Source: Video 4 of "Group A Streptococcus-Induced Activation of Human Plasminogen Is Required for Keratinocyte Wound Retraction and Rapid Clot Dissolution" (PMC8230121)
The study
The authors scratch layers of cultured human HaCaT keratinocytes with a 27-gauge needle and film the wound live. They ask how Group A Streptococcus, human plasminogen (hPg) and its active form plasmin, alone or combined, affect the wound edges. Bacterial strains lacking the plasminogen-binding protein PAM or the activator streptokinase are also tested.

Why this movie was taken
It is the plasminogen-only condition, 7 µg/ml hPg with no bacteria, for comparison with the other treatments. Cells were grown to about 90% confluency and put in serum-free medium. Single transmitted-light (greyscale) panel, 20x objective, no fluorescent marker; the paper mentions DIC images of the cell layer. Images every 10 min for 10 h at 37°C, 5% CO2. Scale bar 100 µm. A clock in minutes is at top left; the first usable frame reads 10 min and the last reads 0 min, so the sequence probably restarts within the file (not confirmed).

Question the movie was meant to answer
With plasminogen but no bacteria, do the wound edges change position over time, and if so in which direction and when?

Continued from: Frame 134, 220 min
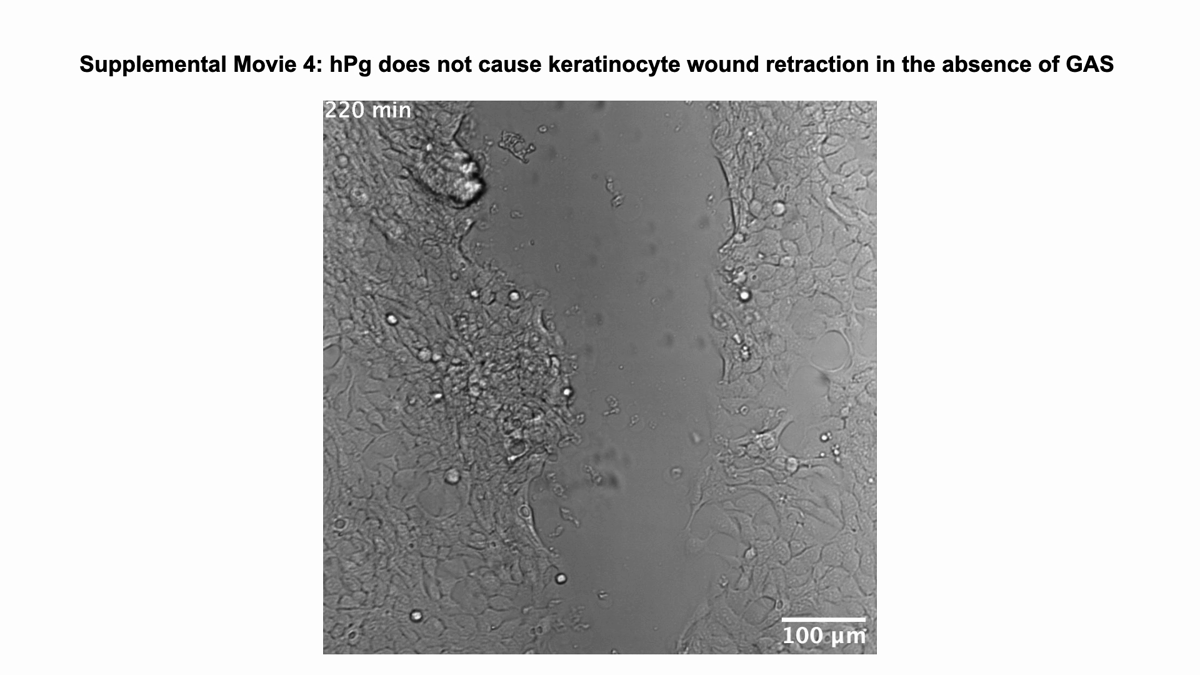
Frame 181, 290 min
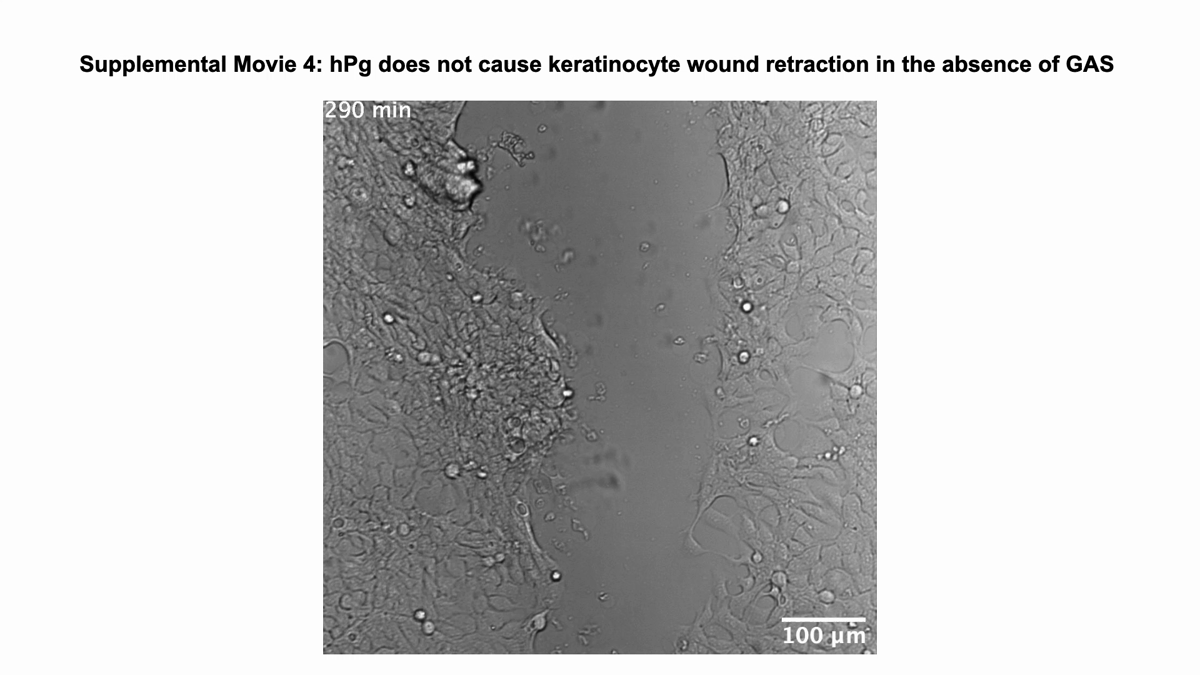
The keratinocytes have almost stopped closing the wound, and parts of both margins have begun to slip back. The bulge's front and the clump above it stay within about 5 µm over 70 minutes, but the shoulder between them reaches its farthest point at about 250 min and then falls back about 10 µm. Part of the bulge's front has smoothed into a taut arc, probably contractile actin between anchored cells. Traction and tension may be nearly balanced, although the serum-free medium could also limit crawling.

On the opposite rim, much of the remaining fold relaxes, leaving a short arc, and the upper edge slips a further 5 µm or so, while the lower front gains at most 5-10 µm. The star-shaped group behind the break loosens after about 250 min, but the oval beside it stays open and another appears, so the group's rearrangement left lasting openings. Farther along that front, a clear area with a smooth curved border appears, and at about 290 min a new opening some 20 µm wide forms just behind the upper rim.

Plasminogen alone causes no wholesale retraction. The slow slippage and opening sheet show contraction gaining on adhesion, but cannot show whether any plasmin formed.

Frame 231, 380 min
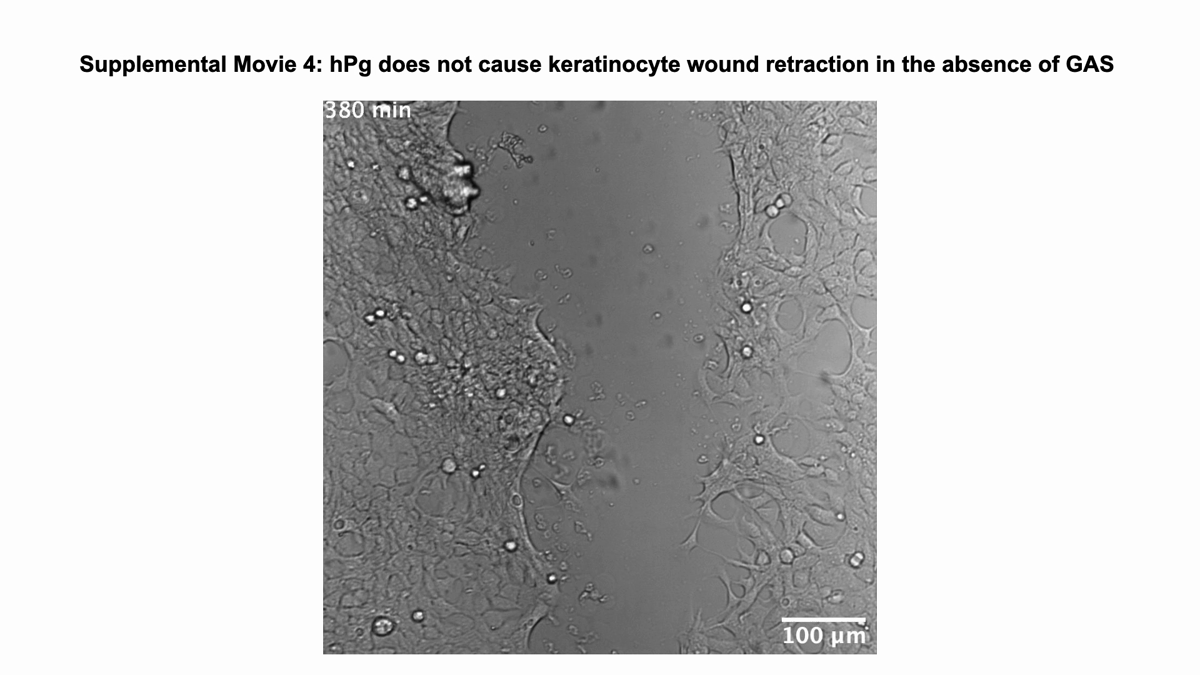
The keratinocytes are still not closing the wound, and the sheet behind the thin rim is now pulling into a looser, more open network. Its cells become spindly or star-shaped, and the smooth-edged ovals multiply and grow: the one just behind the upper rim widens from about 20 to 45 µm. Around 330-360 min the clear area at the front loses its curved border, leaving cells with pointed tails facing the gap. Parts of this edge give back about 5-15 µm, and the upper rim slips another 5-10 µm. Contractile cells are probably pulling on too few neighbours and substrate contacts, though very thin cells may still cover some ovals. Serum-free stress or slow cell-made plasmin could each contribute.

On the heaped side, the bulge's leading point gives back only about 5 µm while its lower flank draws into a long, taut arc, probably under actomyosin tension, leaving a star-shaped cell outside it on a thin tether. Behind the upper thin rim, a cell that had been round for over three hours splits in two at about 350 min, so division, though slow, probably continues. Bright beads also become pairs in the heaped sheet, but they do not respread, so those may be dying.

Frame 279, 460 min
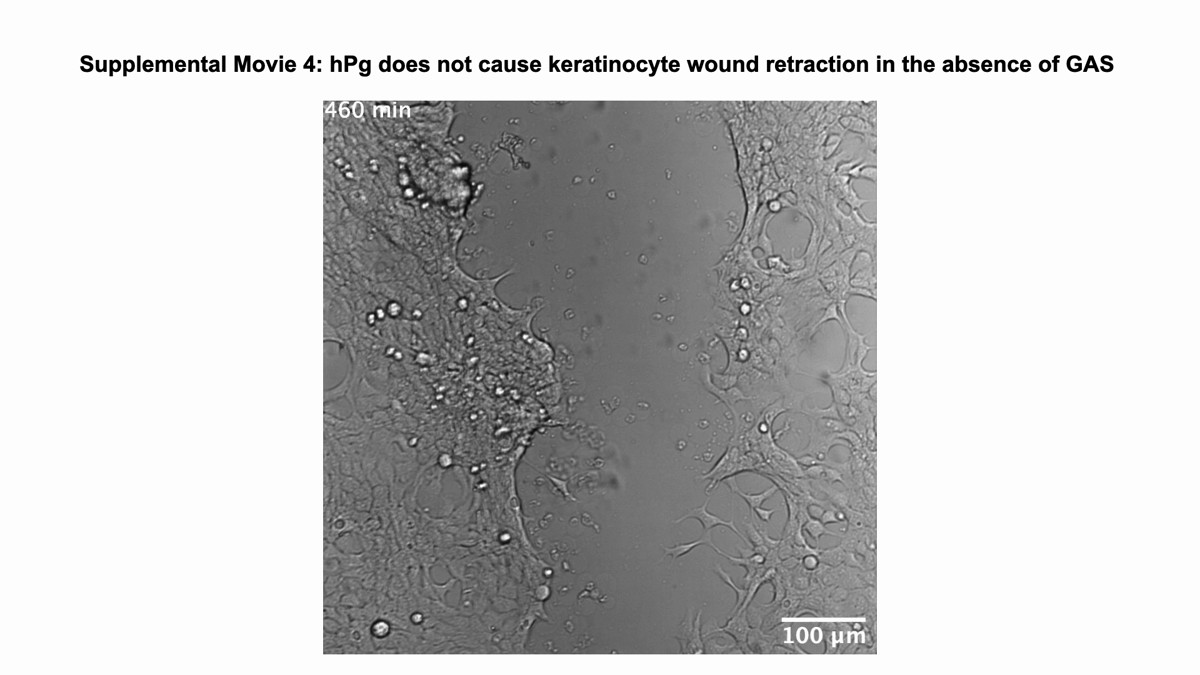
The keratinocyte margins give back more ground on both sides as contraction draws more of each edge into taut arcs. Between the clump and the bulge, the fairly straight shoulder becomes scalloped by about 420 min, with pointed cells anchoring shallow curves. The bulge's lower flank withdraws roughly 10-15 µm and the upper stretch of the opposite rim about 10 µm, while the bulge's front holds. Opposed directions, and the tethered star-shaped cell that stays put in the gap, rule out stage drift. Actomyosin cables pulling between the remaining adhesions probably account for this.

Behind the lower part of the thin rim, the network opens further: one oval widens, while spindly cells lie around it and out into the gap, either protruding or left attached as the sheet thins. From about 400 min more small, bright rounded cells or blebs dot the heaped sheet, suggesting stress or death.

The withdrawal now involves several stretches of both margins, but it remains small and slow, with most cells attached. Weak cell-made plasmin and serum-free stress remain indistinguishable without a no-plasminogen control.

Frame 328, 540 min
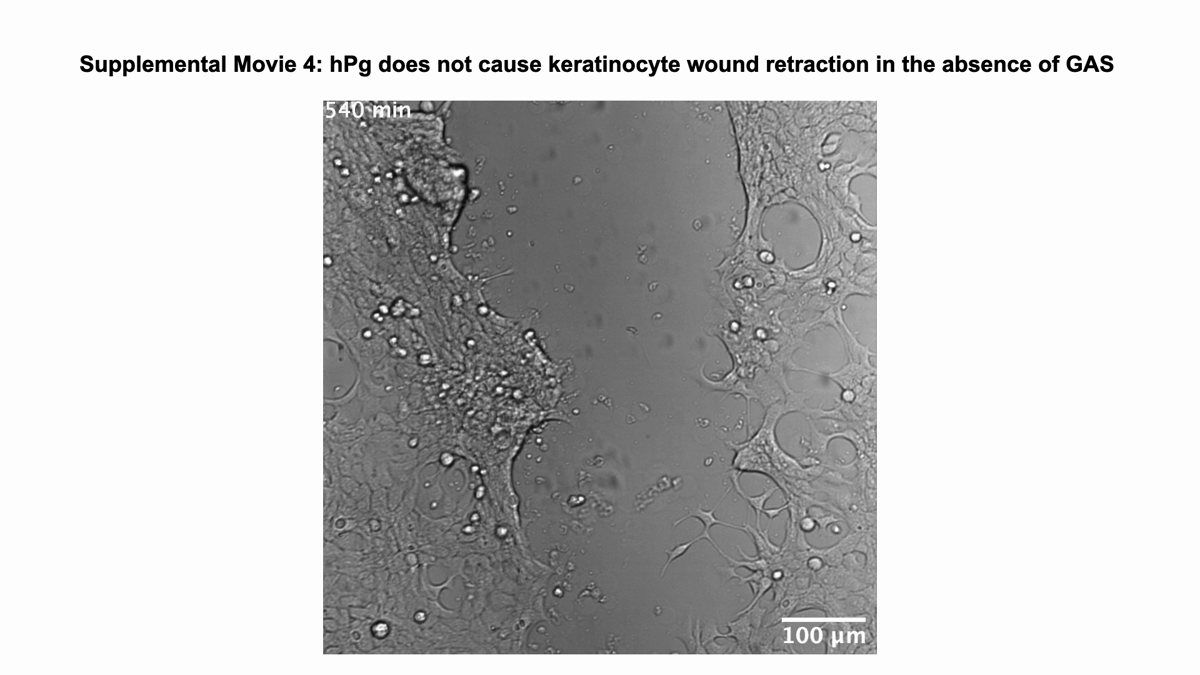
The keratinocytes are still losing ground locally, as contraction outpulls the few cells that anchor each margin. The clearest case is the wedge of cells below the break in the thin rim: its tip withdraws roughly 25-30 µm over 80 minutes, mostly after 520 min, and thickens into a compact edge. Nearby ovals widen, and the spindly cells below stay put, so some of them were probably left behind rather than reaching forward.

On the heaped side, pointed cells along the shoulder thin to fine spikes, and the lower one gives way after 520 min. They are probably leaving retraction fibres as actomyosin tension exceeds integrin grip. The tethered star-shaped cell in the gap stretches into a spindle at about 490 min, then loses its link to the margin and rounds up by 510 min, with a beaded thread briefly marking the broken tether. It stays a lumpy, blebbing cluster, which fits adhesion loss and death better than mitosis. Bright rounded cells keep accumulating across the heaped sheet.

The bulge's front and the upper thin rim nearly hold, so this is patchy anchor failure rather than retreat of whole margins. It fits serum-free stress in a sparse sheet; a small plasmin contribution is not excluded.

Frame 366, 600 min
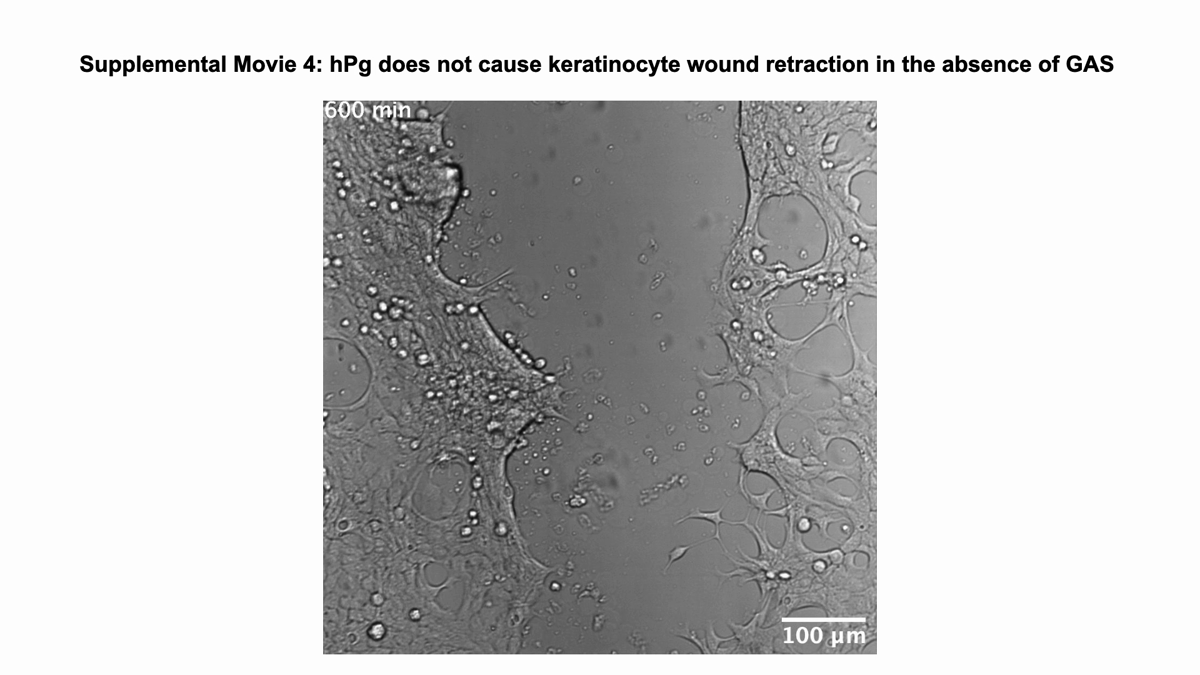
The keratinocytes end the movie contracting between fixed anchors. The bulge's leading point holds, but its ragged upper flank draws back about 15-25 µm, mostly from 550 to 580 min, into a taut, nearly straight edge. Actomyosin tension probably pulls it in as intervening cells lose grip: several round up and remain as a row of beads just outside the new edge, perhaps shed or dying. Bright rounded cells across the heaped sheet are now two to three times as many as before 400 min. The shoulder above sinks into a deeper arc, although a few spikes still hold.

Behind the thin rim, the sheet parts around 560-580 min, leaving a narrow strand studded with rounded cells between two ovals. This adds one more opening to a network that has been growing well behind the front for hours, so weakening is not confined to wounded edges. The upper rim slips a last 5-10 µm.

Plasminogen alone thus accompanies early closure, a stall and slow, local withdrawal, without wholesale retreat; the bulge's tip keeps most of what it gained after its recoil. Serum-free stress in a sparse sheet could suffice, and slow cell-made plasmin cannot be excluded.

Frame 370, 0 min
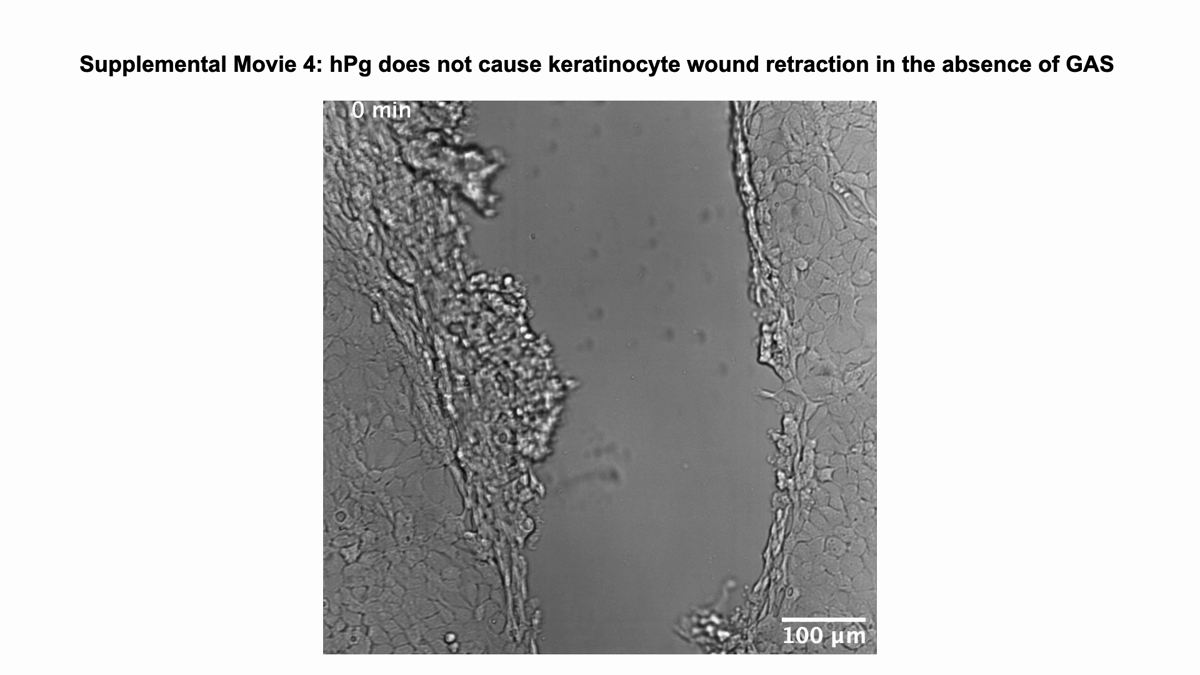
The keratinocytes have not reversed their behaviour: the clock returns to 0 min, so the file has restarted with the freshly cut sheet, its heaped ridge, folded rim and closed polygonal cells. The pointed cells at the break are already present, so they were not a response to the first minutes of recording.

This start is useful as a baseline. By 600 min the thin rim's middle and lower parts lie roughly 20-50 µm farther into the gap. Its upper part is almost where it began, because it advanced some 35-40 µm by about 150 min and then slowly gave that back. Behind it, tightly packed cells have become a network around large ovals, so the rim's gain came with thinning of the sheet, probably stretched by contraction.

The bulge's tip ends level with or slightly behind its 0 min position, and its upper flank about 30-50 µm behind. Much of that is loose heap recoiling and flattening in the first minutes; crawling then regained most of it at the tip, and late anchor loss took ground back along the flank. The uneven pattern argues against drift, and plasminogen's own effect still needs an untreated control.

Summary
HaCaT keratinocytes move a wound edge through the balance of actin-driven spreading, integrin grip, cell-cell junctions and actomyosin tension. From 0 to 10 min the peeled heap recoiled, its free face dropping back roughly 60 µm at the bulge, and a further 10-20 µm by 20 min. From about 40 to 140 min both margins advanced. The heap flattened and dispersed into the sheet, and by about 190 min its bulge had regained most of its recoil; cells around the break in the thin rim gained perhaps 50-90 µm, partly by unfolding. Contraction took over stretch by stretch rather than all at once. The upper thin rim advanced 35-40 µm, then slipped back slowly from about 150 min until it was almost at its start. The heaped shoulder slipped from about 250 min, its lower flank by 380 min. Clear ovals opened behind the thin rim from about 140 min and made a network by 380 min. From 460 to 600 min anchors gave way and edges withdrew locally, probably because contraction outpulled adhesion. The margins never met.

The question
Yes, the edges move, mainly inward at first. The frames at 40, 90 and 140 min show both margins entering the gap after the heap's initial recoil. Withdrawal is slow and patchy, starts at the upper thin rim soon after 150 min, and reaches about 10-40 µm by 600 min, depending on place. Against 0 min, the thin rim finishes ahead in its middle and lower parts and level at its top, whereas the bulge is level or slightly behind. There is no wholesale retreat: in the paper's plasmin movie the wound widens several-fold within about 25 min. But "no retraction" would overlook these slow losses. The movie answers the effect of plasminogen only partly: there is no untreated control, plasmin was not measured, and this is one field.

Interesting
First, a closed sheet became a network of ovals well behind the wound, beginning while the edge still advanced (0, 140, 220 and 380 min). Sparse cells may be contracting apart, with stress or pericellular proteolysis weakening contacts. Similar smooth ovals form within about 25 min in the plasmin movie and by 380 min with plasminogen plus streptokinase-deficient bacteria. With bacteria but no plasminogen, spindly cells also frame openings, some from the start, so ovals alone do not prove plasmin. I am confident of the change, not the cause. Membrane and E-cadherin labels, with blebbistatin, aprotinin and no-plasminogen wells, would test this.

Second, much of the needle-peeled heap apparently respread and rejoined the sheet (10 to 190 min), so early closure may measure recovery of displaced cells as much as migration. Elsewhere, low-dose plasmin raised HaCaT chemotaxis in serum-free medium (PMC2486324), so a little cell-made plasmin might even help closure. Labelled nuclei could be tracked, or heaped wounds compared with barrier-made gaps.

Third, bright rounded cells in the heaped sheet stayed roughly constant until about 400 min, then rose two- to threefold by 600 min. Earlier, several rounded cells behind the thin rim split and flattened (60-200 min), as in mitosis; most late ones never respread and may be dying, which could weaken the edge. A histone reporter with annexin V or a caspase dye, with and without serum, would separate them.

